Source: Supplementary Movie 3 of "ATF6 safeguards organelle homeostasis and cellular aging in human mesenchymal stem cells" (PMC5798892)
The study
The authors differentiate H9 human embryonic stem cells, with or without ATF6, into mesenchymal stem cells (hMSCs) and examine their organelles, growth and gene expression. They also use lentiviral shRNA to knock down individual genes, including FOS, in hMSCs with normal ATF6.

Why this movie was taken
It is the control for the FOS knockdown experiment. It shows living hMSCs with normal ATF6 (ATF6+/+) that were mock-transduced, to be compared with cells given FOS shRNA in another movie. The cells were transiently transfected with KDEL-mCherry, which labels the endoplasmic reticulum (ER), shown here in greyscale. Imaging was by TIRF structured illumination microscopy, which excites only about the 100 nm nearest the coverslip, at 37 °C and 5% CO2. Single panel; reconstructed images at 1 frame per second; the printed clock runs from 0 to 99 s. Scale bar 3 µm.

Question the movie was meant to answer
What does the ER look like in these control cells, how are its tubules arranged, and does the arrangement change over the recording?

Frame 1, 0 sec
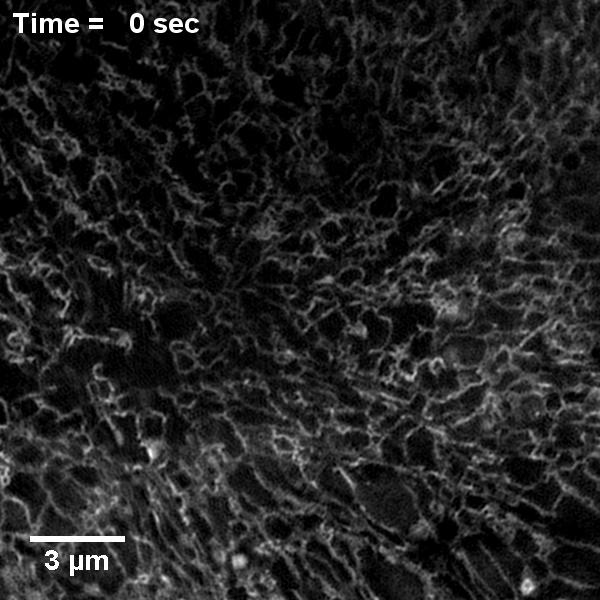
The ER of this mesenchymal stem cell spreads along its basal surface as a continuous membrane network, and KDEL-mCherry, retained in the lumen, reports where that lumen runs. In other animal cells, reticulon-family proteins curve ER membrane into tubules, atlastins fuse tubules into three-way junctions, and microtubules and their motors extend and pull them, so the mesh is normally remodelled within seconds. ATF6 is an ER-resident stress sensor that, once cleaved, switches on genes for folding capacity and ER membrane. The study asks whether FOS also affects ER organisation; this mock-transduced ATF6+/+ cell sets the baseline.

At 0 s the network is well developed: thin tubules meet at many three-way junctions and enclose polygons mostly about 0.3–0.6 µm across, with a minority near 1 µm or wider. Its arrangement varies locally, from small, irregular meshes across much of the cell to longer, roughly parallel tubules in the region near the scale bar, probably aligned with the cytoskeleton. Larger gaps may hold other organelles. Hazy patches could be small sheets, tightly packed tubules or ER slightly above the focal plane, and a few bright spots could be local accumulations of the marker. Because TIRF samples only ER near the coverslip, the perinuclear sheets are probably missed. One frame cannot show how stable the junctions are.

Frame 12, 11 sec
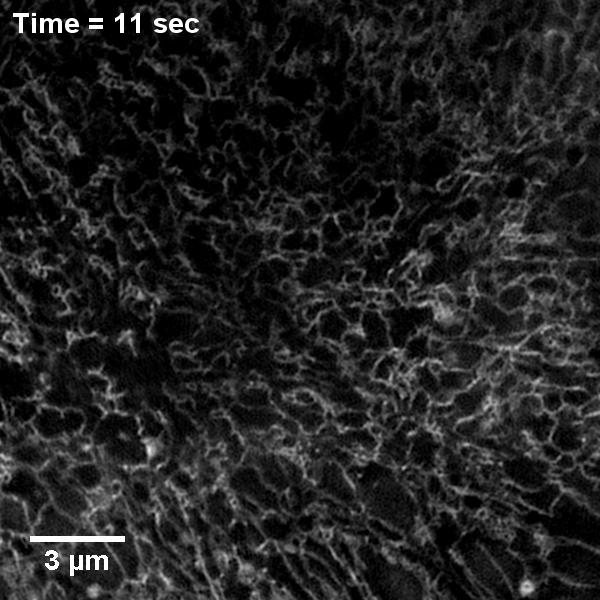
The ER keeps its overall architecture while remodelling individual tubules within seconds. The dense small-meshed regions and the parallel tubules near the scale bar stay in place, and several larger gaps persist, including the oval one with faint signal inside. That fits stable obstacles, perhaps other organelles, although the movie does not identify them.

Within this frame, tubules bend, shift and change their connections. In the right half of the cell, a short curled tubule visible at the start straightens and merges into a changing cluster of small loops, while a nearby open polygon becomes irregular and partly crossed by tubules. By 11 s a straighter, longer strand runs through the mesh to the right of this cluster, possibly a tubule drawn along a microtubule. Neighbouring polygons keep their outlines, so turnover is local. Probably fusion, junction sliding and motor pulling act together, though tubules moving in or out of the thin TIRF layer could mimic some gains and losses.

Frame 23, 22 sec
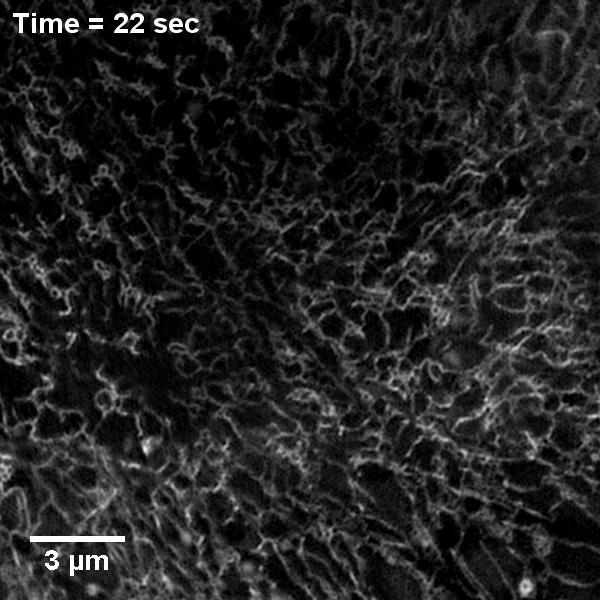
The ER keeps breaking and remaking individual connections while the mesh around them holds. The straight strand right of the loop cluster, noted at 11 s, does not last: its left part fades by about 15–16 s, leaving a more open space beneath the hazy patch. A tubule that had been pulled out but not stably anchored would probably retract like this, although lifting out of the TIRF layer would look the same.

Other tubules appear as this one goes. Short tubules with apparently free ends project into the open polygon beside the patch late in the interval, and by 22 s a thin, straight tubule runs obliquely above it. Its straightness suggests pulling along a microtubule, which is not labelled here. The patch itself becomes less compact and more of its signal resolves into fine strands and loops, favouring crowded tubules over a stable sheet.

The polygons just to the left, the oval gap and the parallel tubules near the scale bar persist, so connections turn over faster than the regional layout.

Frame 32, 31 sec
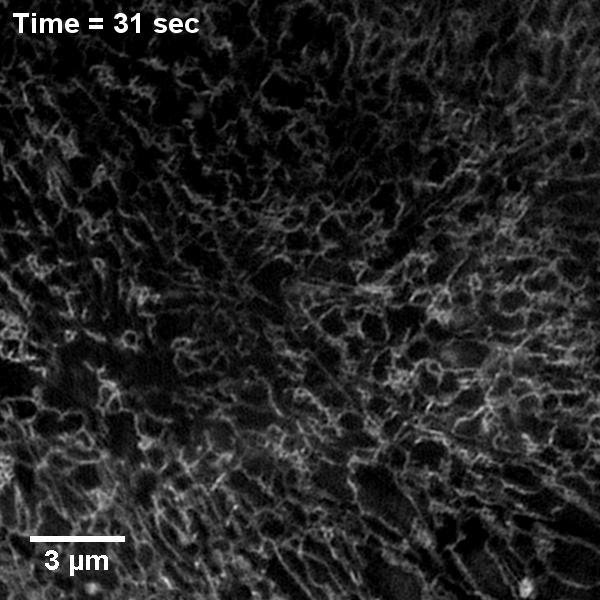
The ER is converting a loose end into a closed mesh while straight tubules are drawn across other parts of the network. Of the two short free-ended tubules noted at 22 s, the one nearer the hazy patch reaches it by about 26–29 s, and by 31 s a small closed polygon lies beside it, probably because the tip fused with its neighbour, as atlastin does in other cells. The other tubule stays rooted in the strands below, but its tip still ends blindly in the open polygon at 31 s, so a free end can last many seconds without finding a partner.

Nearby, two closely spaced strands become a small closed loop by about 24 s, and it persists to 31 s. The elongated polygon to its right becomes rounder, which fits membrane tension shortening its edges as junctions slide.

To the left of this region, long, nearly parallel strands emerge from about 26 s and converge on a bright junction, while a wedge-shaped gap opens beside them by 30–31 s. Farther down, above the oval gap, a thin, straight oblique strand is now continuous where none was clear before 22 s. Microtubule-based pulling could align tubules this way, although ER entering or leaving the TIRF layer could also contribute.

The oblique tubule above the patch survives but looks fainter, and the regional layout still holds.

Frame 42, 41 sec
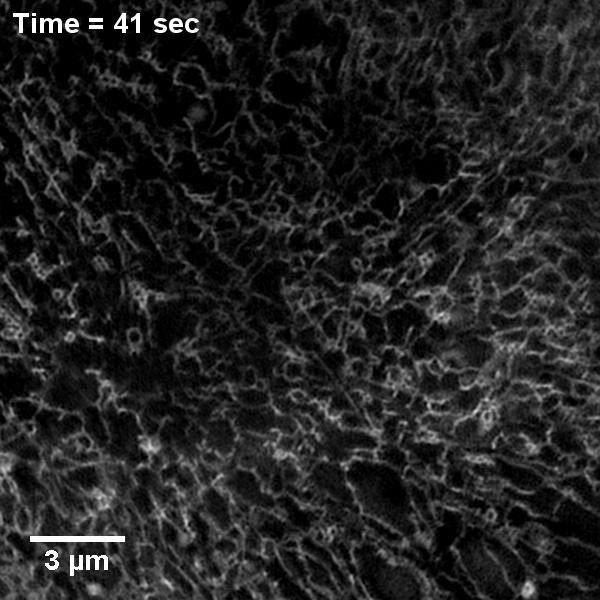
The ER is dismantling one aligned array while drawing straight tubules elsewhere. The long strands that converged on a bright junction beside the wedge-shaped gap survive to about 34 s, then give way by 36 s to small loops and a compact bright cluster; the wedge loses its sharp outline. So the alignment was transient, probably because the tubules lost tension or their microtubule attachment, although some may have left the TIRF layer.

Just below, two rounded polygons are reshaped, and straight strands cross this area by 41 s, so even well-formed meshes are not permanent. Farther down, a faint oblique strand becomes part of a clearer pair that meets near the upper edge of the large oval gap, again consistent with pulling along microtubules.

To the right of these strands, a small ring appears at a branched junction by 36 s and remains at 41 s, perhaps a newly closed loop. The oval gap persists, its upper border now more continuous, as if the ER is wrapping a stable obstacle.

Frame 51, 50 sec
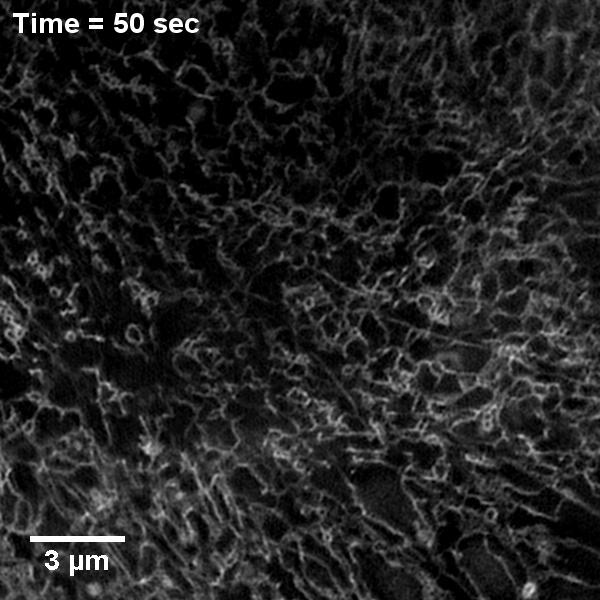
The ER is throwing straight tubules across open spaces. At 43–44 s a sagging tubule lies above the rounded hazy area on the cell's right side; by 45 s a straight one bridges the gap, and it remains through 50 s, when it can be traced farther left. It follows nearly the same path as the straight strand lost at 15–16 s, as if both used one track, probably a microtubule, though movement into the TIRF layer could contribute. A second straight strand appears to its upper left at about the same time.

The free-ended tubule in the polygon beside the patch stays unattached until about 46 s; at 47 s its tip meets the left end of the new tubule, a probable fusion or brief contact. Below the hazy area, a blunt branch hanging into a mesh lengthens by 45 s, but its tip stops short of the far edge, so that mesh is indented rather than divided.

Along the oval gap's upper border, a straight strand about 4 µm long forms at 44–47 s; its right half dissolves at 48 s and short parallel strands follow. One of the oblique pair above the gap fades by 50 s; the other keeps its upper part but loses contrast at its lower end.

The hazy patch shows fine loops and strands, which could be clustered tubules or, as described in COS-7 cells, a sheet with nanoscale holes (PMC6314542).

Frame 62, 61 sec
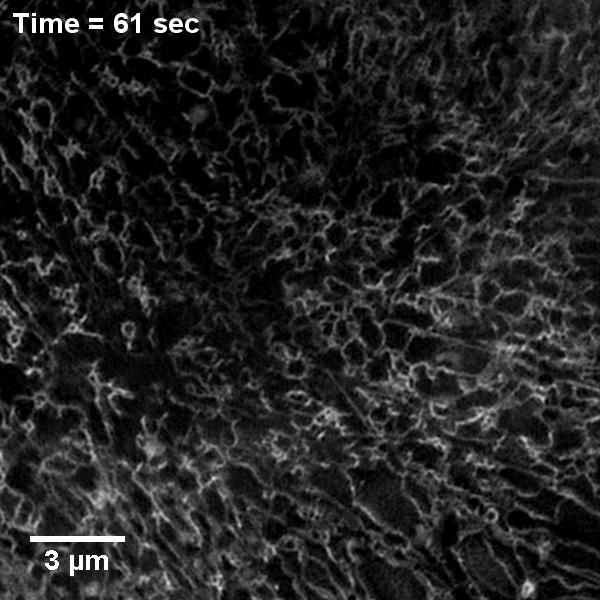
The ER is keeping some of its new straight tubules and losing others. The tubule that bridged the gap above the rounded hazy area stays throughout. By 57–61 s its left end meets a junction and it forms the upper edge of an open mesh, as if a drawn-out tubule has been anchored, probably by fusion. The second straight strand, to its upper left, is no longer distinct by about 56 s, and rounded polygons occupy its path; it may have retracted or left the TIRF layer.

The oblique strand above the oval gap regains its lower end by about 58–62 s, while its upper part never left. The gap was therefore local, either a slight movement in depth or regrowth along the same path. Toward the cell's lower right edge of view, two fine strands join the parallel tubules there by 59 s, so that array is gaining members.

Just below the hazy area, the hanging branch reaches the far edge of its mesh at about 52–58 s, then pulls back by 61 s, leaving one wider mesh; if it fused at all, the link did not hold. Farther up, a small ring opens into a larger mesh with a bright lower edge, and straight strands newly cross the region beneath it. The oval gap persists.

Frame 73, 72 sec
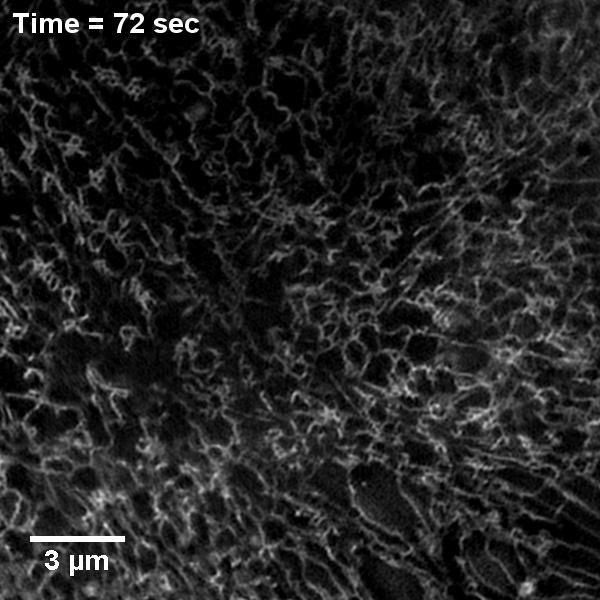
The ER is lining up straight tubules along new tracks, with its fine mesh intact around them. To the upper left of the hazy patch, short oblique fragments at 63 s become several longer, nearly parallel strands by 68–72 s. On the cell's left side, another straight path running toward the cell's middle becomes clearer from about 63 s and reaches roughly 4 µm by 67–69 s. Near the lower right edge of view, a further fine strand lies parallel to its neighbours by 71–72 s, crossing what had been an open space. Several tubules sharing one direction suggests microtubules guiding their extension or sliding, although strands settling into the TIRF layer could add to the effect.

The tubule over the rounded hazy area stays anchored, while the mesh at its left end becomes rounder by 65–66 s, probably as membrane tension shortens its edges. Below it, the hanging branch faintly reaches across the widened mesh at 62–65 s, then shortens to a blunt loop by 66–67 s. It therefore probes the space repeatedly without making a lasting link; a faint lower part could also be dipping in and out of the TIRF layer.

The oval gap keeps its place with a sharper, nearly continuous border, still consistent with ER wrapping a stable obstacle.

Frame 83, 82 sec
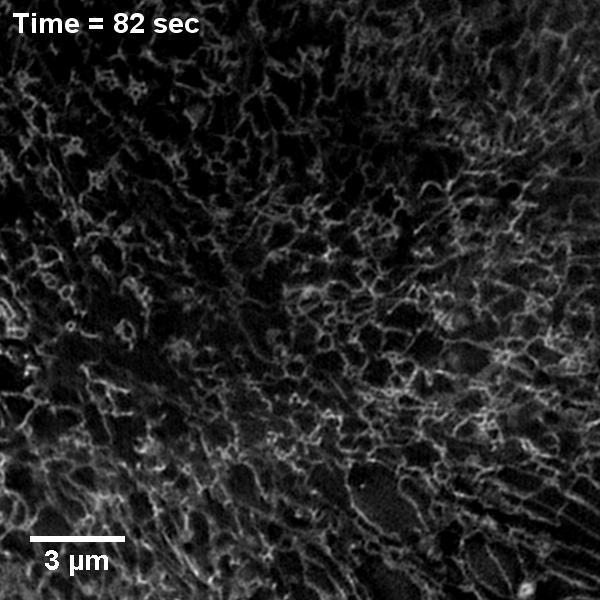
The ER gives up one aligned array while drawing out a new tubule nearby. The nearly parallel strands to the upper left of the hazy patch hold to about 74 s, then thin out. By 77 s one short oblique strand is the clearest remnant, beside a darker gap. From about 79 s a longer strand crosses just above the patch at a shallower angle and persists. If microtubules guide these tubules, the ER probably uses each track only briefly here, though movement through the TIRF layer could contribute. The array near the lower right edge of view behaves differently: its fine parallel strands remain through 82 s.

The anchored tubule over the rounded hazy area survives, supporting stable fusion. Below that area, the hanging branch stretches almost to the opposite edge at 80 s, then shortens to a blunt hook by 81–82 s, so its contact remains labile. Toward the top of the cell, rounded, wavy meshes become narrower with straighter sides, as if their tubules came under tension.

The left-hand straight path is less continuous by 82 s. The oval gap persists, and a strand to its right now bows around a narrow mesh.

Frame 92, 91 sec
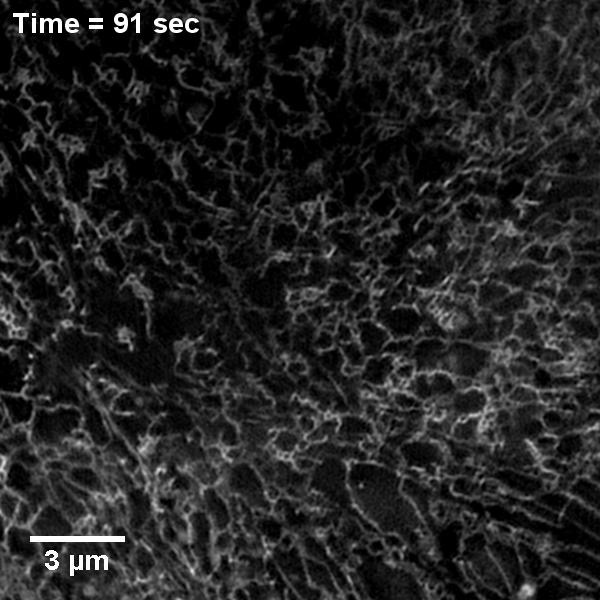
The ER rapidly lays a long paired tubule track across the region above the scale bar. A short bright strand is visible at the lower end by 84 s and is longer at 85 s. By 86 s, two closely spaced, nearly parallel strands run about 4–5 µm up to the branched tubules beside a dark gap. They persist to 91 s, although the lower part looks less distinct. The visible upper end advances roughly 1.3–1.7 µm in each second, of the same order as the 1 µm/s reported for growing ER tubules in other cells (PMC11494354), so motor-driven sliding along a microtubule or small bundle is plausible; existing tubules settling into the TIRF layer may also contribute.

The branched tubules at its upper end briefly close a small loop at 85 s, then curl into a hook, so nearby junctions are also rearranging. Across the dark gap, loose branches curve into a nearly closed ring by 88–91 s.

The strand crossing above the hazy patch is gone by 91 s. The anchored tubule over the rounded hazy area survives on its right, but its left part loosens from about 83–89 s and by 90–91 s it arches over two rounded spaces, so even a long-lived link is reshaped. The branch below hangs as a blunt hook that does not reach the opposite edge. The oval gap stays put.

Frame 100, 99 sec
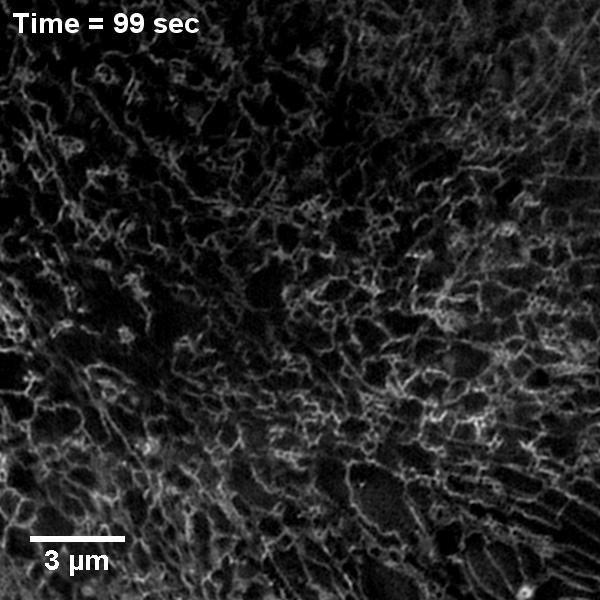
The ER is arranging straight tubules against the upper edge of its crowded hazy patch, ending the recording still remodelling. Strands gather there by about 94–95 s, and by 98 s one runs obliquely away from the patch. A separate branch reaches a polygon to the right. Their straightness again suggests pulling along microtubules. The patch itself does not dim as they appear, so the movie does not show that it supplies their membrane; strands entering the TIRF layer could contribute.

The long-anchored tubule below the patch remains arched, and an oblique link now joins its left side to the patch, so even this durable connection is rearranged. On the left, the paired track persists beneath an arched upper end, while the nearly closed ring across the dark gap is no longer distinct. The thin oblique strand above the oval gap is still there, having lasted since about 22 s.

The oval gap persists. Near the lower right edge of view the parallel tubules have become a denser array than at the start, about six or seven strands where a line across them first met three or four. In this control cell, ER architecture is therefore largely stable regionally over 99 s, with one region becoming more aligned, while individual tubules and junctions turn over within seconds; any FOS effect requires the knockdown movie.

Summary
The ER of this ATF6+/+ mesenchymal stem cell is a continuous tubule network whose individual links turn over within seconds while its regional layout largely holds. In other cells, reticulons curve the tubules, atlastins fuse them into junctions, and microtubule motors pull them; none of these is labelled here. At 0 s, small irregular polygons fill much of the basal ER, with longer parallel tubules lower in the view. Of two free-ended tubules at 22 s, one joins the hazy patch and closes a mesh by 31 s, probably by fusion; the other stays blind-ended until about 46 s. Aligned strands gather at 26–31 s and are gone by 36 s; another array is clear at 68–72 s and thins by 77 s. Some links last: a straight oblique strand above the oval gap persists from about 22 s to the end, and a tubule bridging a gap from 45 s survives, though its left part is reshaped from about 83–91 s. A paired track about 4–5 µm long appears by 86 s and remains at 99 s. Near the lower right edge of view, parallel strands accumulate from about 59 s. The large oval gap persists, its border repeatedly rearranged.

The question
The movie answers the question clearly for the ER near the coverslip in this one cell. The ER is an extended, well-connected network of thin tubules with many three-way junctions, mostly enclosing polygons about 0.3–0.6 µm across with some near 1 µm, longer parallel tubules in some regions and crowded hazy patches. The arrangement does change: links form and are lost locally, and the pattern's correlation with itself falls from about 0.87 after 1 s to 0.59 after 10 s and 0.18 after 90 s. Yet 0, 50 and 99 s show the same type of network, with nearly constant junction density and tubule length per area, without collapse or conversion to sheets. One corner becomes more aligned. It answers only partly for control cells generally: the untransduced ATF6+/+ movie shows a similar polygonal network, but deeper ER is not shown. In the FOS-knockdown movie the strands look shorter and less connected from the first frame; one cell each cannot establish a FOS effect.

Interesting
1. The oval gap, about 3 µm long and 2 µm wide, keeps its place for 99 s and contains faint signal. The ER may be wrapping a large organelle or avoiding an adhesion site. Persistence is certain; the cause is unknown. Co-labelling mitochondria, lysosomes and paxillin, with imaging in depth, would test this.

2. Straight tubules seem to reuse or share tracks. The paired track advances about 1.3–1.7 µm per second (84–86 s), of the order of the 1 µm/s reported for ER tubule growth (PMC11494354); the bridging tubule of 45 s follows the path of a strand lost at 15–16 s; and the lower right array gains parallel strands. Guidance by microtubules is moderately likely, but ER settling into the TIRF layer could mimic parts of it. Microtubule co-imaging, brief nocodazole treatment and fast volumetric imaging would separate these.

3. A branch below the rounded hazy area hangs into a mesh for most of the recording, reaching the far side briefly (about 52–58, 62–65 and 80 s) and shortening again. Failed or reversible fusion is one guess; movement in depth is another, with low to moderate confidence. A membrane ER marker with tagged atlastin and lunapark, imaged faster, could show whether its tip ever fuses.

